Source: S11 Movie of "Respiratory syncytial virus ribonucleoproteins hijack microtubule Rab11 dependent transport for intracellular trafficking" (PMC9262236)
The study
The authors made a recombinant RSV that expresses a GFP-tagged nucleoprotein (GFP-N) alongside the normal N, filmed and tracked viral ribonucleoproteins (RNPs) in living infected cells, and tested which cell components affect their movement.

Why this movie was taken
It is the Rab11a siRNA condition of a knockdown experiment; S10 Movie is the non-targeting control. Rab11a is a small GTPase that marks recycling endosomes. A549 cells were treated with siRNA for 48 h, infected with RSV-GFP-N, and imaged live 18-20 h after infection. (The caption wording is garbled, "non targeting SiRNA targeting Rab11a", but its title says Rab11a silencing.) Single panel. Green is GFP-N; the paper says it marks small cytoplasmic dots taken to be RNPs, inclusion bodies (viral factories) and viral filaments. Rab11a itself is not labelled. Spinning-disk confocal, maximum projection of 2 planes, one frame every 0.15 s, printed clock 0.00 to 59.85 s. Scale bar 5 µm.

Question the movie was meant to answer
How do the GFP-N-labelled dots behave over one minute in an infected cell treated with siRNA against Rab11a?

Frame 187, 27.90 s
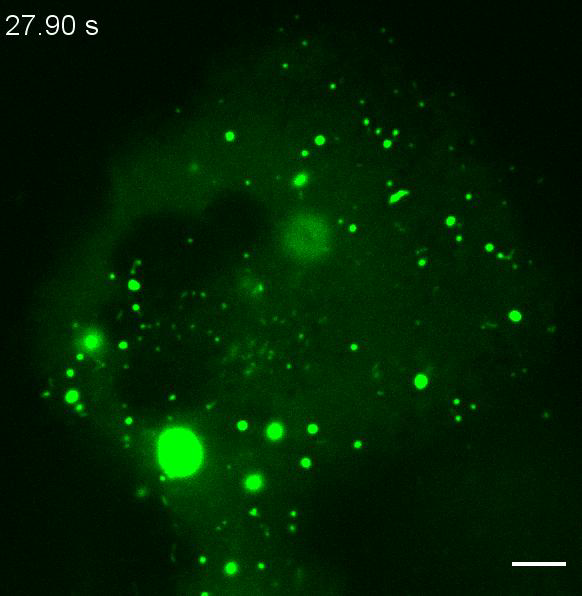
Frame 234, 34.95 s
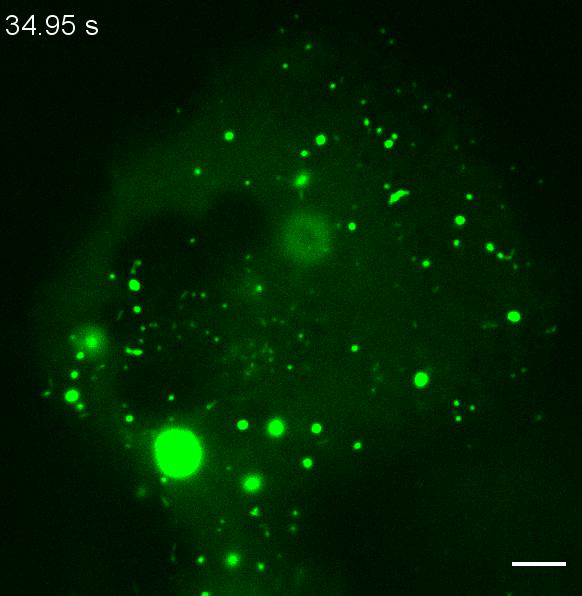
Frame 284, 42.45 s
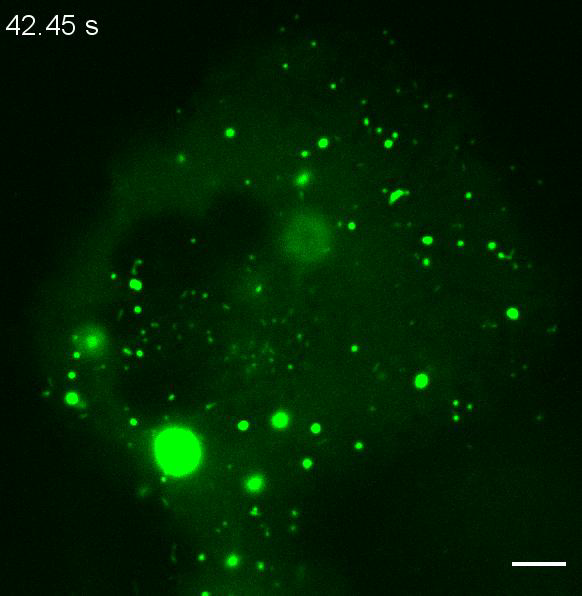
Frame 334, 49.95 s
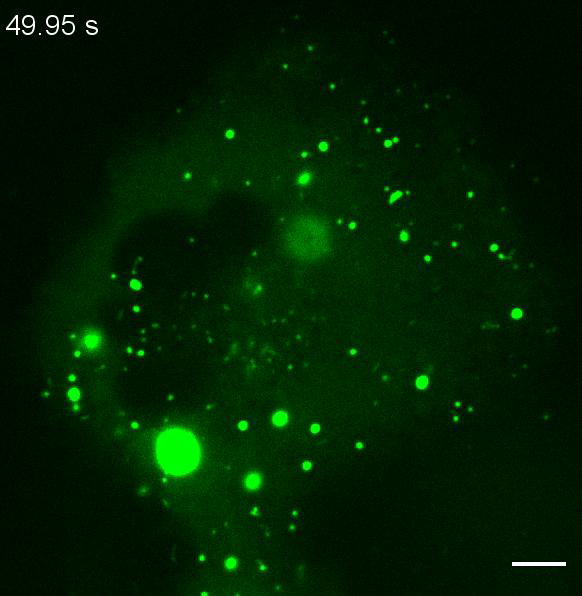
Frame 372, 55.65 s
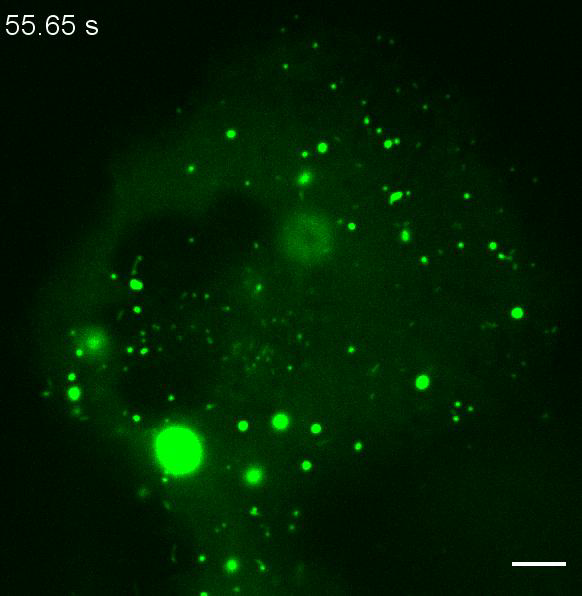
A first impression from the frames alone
A compact GFP-N body stretches, necks and becomes two separate dots. Seen: a compact body becomes oval by about frame 210, a rod nearly 2 µm long by frame 234, and a thinned rod by about frame 263. It is two dots of similar size by frame 284, and these end nearly 3 µm apart. The earlier notes record that summed GFP-N was roughly conserved. Known: RSV inclusion bodies are liquid-like, and liquid droplets normally fuse or round up. Inference: an outside force, such as motors or a membrane attached at two points, may pull a small viral condensate or RNP bundle in two. That would be a way to partition viral N in the cell. Two overlapping structures sliding apart remains possible.

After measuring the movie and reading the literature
A viral protein blob stretches and splits
In one cell infected with respiratory syncytial virus, one small round blob of viral nucleoprotein lengthens into a strand about 2 µm long, thins, and comes apart into two nearly equal pieces that round up, one of which later moves away.

This rests on one event in one cell; none of five other movies shows a completed split. No force, membrane or microtubule is labelled, so the cause is untested.

Respiratory syncytial virus keeps its nucleoprotein N in large inclusion bodies, small mobile dots and filaments. Inclusion bodies are described as liquid-like, so fusion and rounding are expected. Here one small N body does the opposite.

For 30 s it is a single compact, partly saturated body just under 1 µm across, beside the dark nuclear area. From about frame 208 its right edge advances 1.5 µm in 6 s while its left edge hardly moves. The rod reaches about 2.3 µm at frame 251, then stops lengthening and slightly shortens while its middle thins, and it separates at frame 273. The left piece starts as a short rod and rounds within about 7 s. GFP ratio is about 0.9. Total GFP-N, fitted with allowance for clipping, agrees to about 20% between parent, rod and daughters, although early daughters are about 10% brighter than the typical parent. The pieces stay 1.1-1.3 µm apart for 15 s. Only in the last 4 s does the right piece run off at about 0.45 µm/s, elongated along its path.

The reader's description holds. I read it as division of one soft body: drawn out from one side, then necking and retracting. A continuous bridge and a rod-shaped fragment that rounds argue against two bodies sliding apart; the unchanged sum argues against two stacked planes. A clump within one plane remains possible. The pause before the break, and a stretch speed below typical microtubule runs, weaken the idea that motors snapped it.

Nothing ties it to Rab11a knockdown. In the non-targeting control one body becomes a 2.2 µm spindle and rounds again. Automatic flags for round-to-rod change occur in each 60 s movie, including 2 of 27 bodies in nocodazole, but only that control case was checked by eye. The split detector missed a small bud shed in the main movie, so it gives no rate.

The source paper mentions stretched fast particles, exit from inclusion bodies and RNPs that appear pulled by Rab11a, not division; Figs 2 and 6 show tracks and speeds. The nearest known case is influenza vRNP-Rab11 inclusions, with nocodazole-sensitive fission and re-rounding. P-bodies and stress granules divide at ER tubules, and rabies Negri bodies deform and eject RNPs. In RSV, splitting is reported for granules inside inclusions. What remains new is one clear RSV example of a known kind.

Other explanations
1. Two or more sub-resolution bodies clumped together that separate (about 20%). For: a dim dot joins at frames 1-20; near-equal daughters; resolution about 250 nm; daughters slightly brighter in sum than the parent. Against: a continuous bridge, and a left fragment that starts as a 1 µm rod and then rounds. The unchanged sum speaks against stacking in separate planes of the maximum projection, but not against clumping within one plane.
2. A membrane carrier or tubule bearing N that divides as membrane (about 10%). For: RNPs associate with Rab11a in the paper; another curved body is present here. Against: nothing decisive; no membrane label.
3. A flexible viral filament seen end-on that tips over and breaks (about 5%). For: filaments exist. Against: parent is wider than the rod; daughters stay round for seconds.
4. Imaging artefact (<1%): no duplicate frames; nearby dim dots stay in place with steady summed signal.
5. Effect of Rab11a loss: not testable with one cell per condition; shape changes were also flagged in the control, with one seen by eye.

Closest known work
Nearest opened paper: PMC6456594, influenza vRNP/Rab11 inclusions, liquid organelles with frequent fusion and fission, re-rounding, both reduced by nocodazole. Same kind of event; different virus, and inclusions that are not replication sites. What is left as new is one RSV example.
PMC10088059 (opened): P-bodies and stress granules divide where ER tubules cross, about 10 s. Same kind of event, with a mechanism; not viral.
PMC5498545 (opened): rabies Negri bodies fuse, deform reversibly and eject RNPs that travel on microtubules; no symmetric fission in the passages read.
PMC5601476 (opened): RSV granules inside inclusion bodies fuse, split and vanish; N is excluded from them, so a different object.
Abstracts only: PMC7512546, PMC10531356, PMC9239117, liquid-like RSV and metapneumovirus inclusions; PMC5610308, intracellular RSV filament assembly.

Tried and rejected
First crop missed the object. Raw sums are biased by clipping, so a censored Gaussian fit was used; fits at 194, 334 and 372 are poor. Two bodies in separate planes: not favoured by the sum. The S10 'merge' flagged by the detector is two dim dots that meet and soon part, not a fusion. A specific effect of Rab11a siRNA: not supported. Snapping under active pull: weakened, as the rod had stopped lengthening before the break.

